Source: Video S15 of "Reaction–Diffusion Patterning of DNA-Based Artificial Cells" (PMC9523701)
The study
The authors build membraneless, roughly spherical condensates from cholesterol-bearing DNA nanostructures, and pattern them into concentric regions by letting DNA strands diffuse in and bind. No living cells are filmed.

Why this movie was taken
It tests a model artificial cell with two regions. The inner "nucleus" carries a DNA template with a T7 promoter, encoding an extended Broccoli RNA aptamer; the outer "shell" carries capture strands with a sequence complementary to part of that RNA. T7 polymerase, nucleotides and the dye DFHBI are supplied in the surrounding solution. Cyan is a fluorophore on the bridging strand that anchors the template; orange is Broccoli RNA bound to DFHBI, which makes it fluorescent. Single-panel, zoomed-in confocal fluorescence view of one artificial cell. The printed clock runs from 00h30min41s to 16h00min44s, with time zero at the start of the reaction; 32 frames, so about 30 min apart. Scale bar 20 µm.

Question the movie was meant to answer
How do the aptamer and template signals change over time, and where in the artificial cell?

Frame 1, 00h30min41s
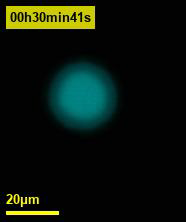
This artificial cell is a condensate of cholesterol-bearing DNA nanostructures, held together by the cholesterols' hydrophobic association and with no membrane around it, so polymerase, nucleotides and dye can in principle enter from solution. Bridging strands anchor the template in the inner nucleus, while the shell carries capture strands. T7 polymerase should bind the template's promoter and transcribe the extended Broccoli RNA, which folds, binds DFHBI and makes it fluoresce. RNA diffusing outward should then base-pair with the shell's capture strands, so that product made in one region is stored in another. The experiment asks whether that happens, and whether the template stays put.

At about 30 minutes the nucleus holds its template anchors: the bridging-strand signal fills a core about 21 µm wide at half its brightness, then fades through a dimmer fringe to about 26 µm across. The fringe could be bridging strand reaching into the shell or out-of-focus light from a round body. The shell has no label of its own here, but the companion bright-field recording of the same artificial cell already shows its outer edge at about 32 µm, so an unlit shell about 5 µm thick surrounds the nucleus. No Broccoli signal is evident in nucleus or shell. Transcription may have begun, but any RNA–dye complex is still too sparse to detect, probably because little has been made or because it has escaped into the surrounding solution.

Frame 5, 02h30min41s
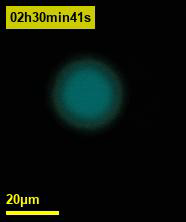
The artificial cell has begun to store its RNA product in the shell. A very faint Broccoli ring becomes discernible around the nucleus between about 1.5 and 2 hours, and by 2.5 hours it is weak but nearly continuous. T7 polymerase is therefore probably transcribing the template, with the RNA folding, binding DFHBI and pairing with the capture strands. The delay likely reflects the time needed to accumulate enough captured RNA to detect. The ring peaks at about 25 µm across, just outside the nucleus and well inside the 32 µm outer edge seen in bright field, so capture starts in the inner shell. That is where RNA leaving the nucleus would first meet capture strands, although RNA re-entering from solution cannot be excluded yet.

The bridging-strand signal has lost nearly a quarter of its brightness, but its core remains about 22 µm wide at half brightness. The anchors thus show no obvious outward spread; photobleaching or gradual strand loss could explain the fading, and these frames cannot separate them.

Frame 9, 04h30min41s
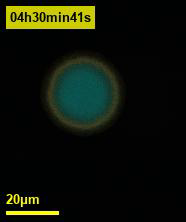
The inner shell keeps accumulating captured Broccoli RNA, so transcription is probably still running: the ring strengthens about threefold from 2.5 to 4.5 hours and now closes around the nucleus as a distinct band about 3 µm thick, peaking at about 25 µm across. The band lies just outside the nucleus, across a slightly dimmer zone, and the outer part of the shell holds only a faint halo. RNA leaving the nucleus would meet these inner capture strands first, so the pattern favours supply from the nucleus. Some of the halo may be RNA already held farther out, and some out-of-focus light from the band.

The nucleus retains its template anchors while their signal keeps dimming, by about another quarter. Its width at half brightness is unchanged at 22–23 µm, so nothing indicates the anchors spreading. The core's slight tint shift probably comes largely from shell above and below it: Broccoli signal over the core rises in step with the shell, at a little under a fifth of the ring's brightness, though some Broccoli in the nucleus is possible.

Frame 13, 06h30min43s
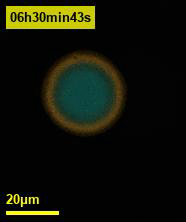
The shell is now clearly loading with RNA product, from its inner part outward. Captured Broccoli brightens through every half hour of this interval, and its band thickens from about 3 to nearly 4 µm. Continued transcription is the likeliest supply, with many capture strands still unsaturated. The inner shell is already gaining only slowly by 6–6.5 hours, while the middle of the shell more than doubles, so the band's peak moves outward from about 25 to 27 µm across and fills part of the zone that was only a faint halo at 4.5 hours. The artificial cell itself does not grow: bright field puts its edge near 32 µm throughout, and the nucleus keeps the same width, so neither swelling nor a focus change explains the shift. RNA passing occupied inner sites to reach free ones farther out fits best.

The shell also loses its mixed signal as Broccoli comes to dominate, so bridging strand there, or its stray light, has become relatively minor. The nucleus keeps its anchors, dimmer but confined to about 22 µm, with no comparable Broccoli build-up. A small dark spot in the shell, persisting from 5.5 hours, may be a local void or inclusion without captured RNA; bright field shows many small granular features in the shell from the start.

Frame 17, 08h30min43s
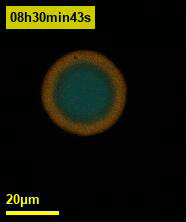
The RNA-loaded zone has now reached the outer boundary of the artificial cell. At 6.5 hours captured Broccoli faded gradually toward the edge; over two hours the outermost shell roughly doubles in brightness while the inner shell barely changes, leaving a fairly even shell about 4.5 µm thick with a sharp margin at about 32 µm. Bright field shows the same outer edge throughout, so existing shell is filling rather than new shell being added. This inside-to-outside order fits a reaction–diffusion front: RNA made in the nucleus occupies the nearest capture strands, and later RNA passes on to free ones. Binding mainly from solution should load the edge first, so that route now looks unlikely as the main one.

The nucleus keeps its anchors within about 22–23 µm, still dimming without visible outward spread, and gains no comparable Broccoli. The shell's dark spot persists in the same place, supporting a local void or inclusion.

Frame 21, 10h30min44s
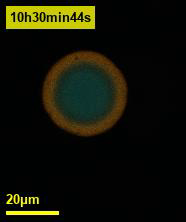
The shell has stopped gaining RNA signal: captured Broccoli levels off after 8.5 hours and is about a tenth dimmer by 10.5 hours, fading fairly evenly across the shell. With the loading front already at the artificial cell's edge, most accessible capture strands are probably occupied, and new RNA would escape into solution, too dilute to see. Transcription could equally have slowed as nucleotides ran low or polymerase lost activity; the shell cannot distinguish these, because it reports bound, dye-lit RNA rather than synthesis rate. Other artificial cells in the companion recordings dip by a similar amount in the same hours, which points to a shared cause, such as the common solution or the imaging, rather than to release peculiar to this one. Dye bleaching or some RNA breakdown or release everywhere remains possible. Loss by release alone might be expected to thin the outer edge first, yet the margin stays sharp.

The two-region architecture holds, with an overall diameter near 32 µm. The nucleus keeps its dimming anchors in place and almost meets the loaded shell: the half-brightness edges of the two lie within about half a micrometre, so the slightly dark zone between them may be just their two blurred margins. The shell's void stays put, suggesting little rearrangement of the condensate there.

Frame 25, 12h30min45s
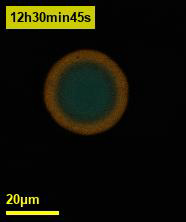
The shell is holding its captured RNA in a near-steady state. Broccoli changes little between 10.5 and 12.5 hours, with no clear continuation of the earlier slight decline, and neither its sharp outer margin nor its inner boundary shifts. This fits capture strands that are close to full and hold RNA in stable base pairs, or a slow balance between loss and rebinding; whether T7 polymerase is still transcribing remains hidden.

The nucleus, by contrast, still loses bridging-strand signal slowly, within the same 22–23 µm or so. This difference may reflect the two reporters: in other work, DFHBI exchanges on and off its aptamer, so light-damaged dye can be replaced between exposures, whereas bleaching of a fluorophore attached to a strand accumulates. My earlier suggestion of dye bleaching in the shell is therefore weaker. Bleaching probably explains the nuclear fading, although even loss of anchors is not excluded. The overall diameter stays near 32 µm and the shell's void persists, so the condensate keeps its two-region structure.

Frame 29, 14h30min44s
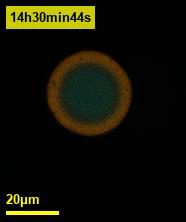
The artificial cell is holding its finished pattern: the shell retains its captured RNA while the nucleus keeps its template anchors, and little has visibly changed in two hours. Broccoli stays about as bright and as even across the shell, with a sharp outer margin and an overall diameter still near 32 µm. Six hours after loading levelled off, this fits stable pairing to nearly full capture strands, though slow release balanced by rebinding or fresh RNA would look the same.

The bridging-strand signal dims by only about another tenth, and its half-brightness width stays near 22–23 µm, so nothing indicates anchors spreading into the shell or the nucleus shrinking.

The shell's void drops out of view around 13.5 hours, then reappears faintly in the same place. Meanwhile a second dark patch, elsewhere in the shell and only faint before, becomes clearer. A slight change in the optical section as the artificial cell drifts would bring one feature into view as the other leaves it, and explains this better than RNA-binding material filling and reopening a gap. The second patch lies close to a granule already visible there in bright field at the start, so some of these spots may be inclusions rather than empty holes.

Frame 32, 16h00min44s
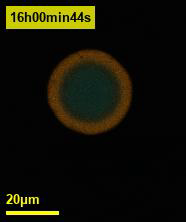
The artificial cell ends the recording with its pattern intact: the shell still holds its captured RNA and the nucleus its template anchors, with no clear change over the last 90 minutes. Broccoli stays nearly constant and even out to the sharp margin, about 32 µm across, and the shell's first void is distinct again in the same place, favouring a shift in optical section over real filling. The bridging-strand signal is slightly dimmer, within a nucleus still about 22 µm wide, and has now lost roughly three-quarters of its starting brightness.

Over 16 hours, then, RNA signal appeared in the inner shell, filled the shell from the inside outward until about 8.5 hours, and largely persisted, while the anchors faded in place. That fits synthesis in the nucleus and storage in the shell. Other artificial cells in the companion recordings lose a similar share of bridging-strand signal, as expected if imaging bleaches the fluorophore. Synthesis itself was never seen directly, and whether T7 polymerase is still active, or the nucleus holds dark, unbound RNA, remains unknown.

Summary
This artificial cell, a membraneless condensate of cholesterol-bearing DNA nanostructures, separates making a product from storing it. By design, T7 polymerase transcribes template anchored in the nucleus. The Broccoli RNA binds DFHBI, diffuses outward and pairs with capture strands in the shell.

At 30 minutes only the bridging-strand signal was evident, in a nucleus about 21–22 µm wide; bright field of the same artificial cell shows the outer edge already at about 32 µm. Broccoli became discernible between about 1.5 and 2 hours in the inner shell, just outside the nucleus, and formed a distinct band by 4.5 hours. The shell then loaded outward, reaching the sharp outer margin by 8.5 hours with no growth of the artificial cell. Broccoli levelled off, dipped by about a tenth by 10.5 hours and stayed nearly constant to 16 hours, as expected if accessible capture strands were nearly full, although slowed transcription could also contribute. The anchors lost about three-quarters of their signal, probably largely by photobleaching, without visible spread into the shell.

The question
The movie answers where and when the signals change clearly, but their causes only partly. Broccoli is absent at 30 minutes, forms a weak inner-shell band at 4.5 hours, fills the shell by 8.5 hours and persists at 12.5 and 16 hours; the nucleus shows no comparable build-up, and its faint Broccoli signal mostly follows the shell's, as stray light would. The template's bridging-strand signal stays in the nucleus in all these frames but dims strongly. This supports RNA capture in the shell, and the inside-out order supports supply from the nucleus. It does not show synthesis there directly, because unbound RNA may be too dilute to see, nor whether fading means bleaching or anchor loss. One artificial cell without a no-polymerase control cannot settle those points.

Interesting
First, the shell loads from inside to outside (2.5–8.5 hours). The inner shell is nearly full by about 6.5 hours, while the outermost part doubles between 6.5 and 8.5 hours. RNA from the nucleus may fill the nearest capture strands before passing on. I am fairly confident of the order, since the nucleus and the bright-field edge keep their size throughout. Varying capture-strand density should change front speed; adding ready-made RNA to template-free artificial cells should load the edge first.

Second, the shell signal peaks at about 8.5 hours, falls by about a tenth within two hours, then stays level. Other artificial cells in the companion recordings dip similarly at about the same time, so a shared cause is likely: the common solution running down, or the imaging. The dip is fairly certain, its cause is not. Adding fresh nucleotides and polymerase, or fresh dye, after 10 hours would separate slowed synthesis from lost dye.

Third, small dark spots in the shell keep their positions relative to the artificial cell as the whole drifts (one from 5.5 hours, another clearest after 13.5 hours), fading in and out of view as if the optical section shifts. This suggests a network that rearranges little; bright field shows granules in the shell from the start, so trapped inclusions are as likely as empty voids. Confidence is low to moderate. Photobleaching recovery of labelled nanostructures would test mobility, and a general DNA stain would show whether the spots lack DNA.

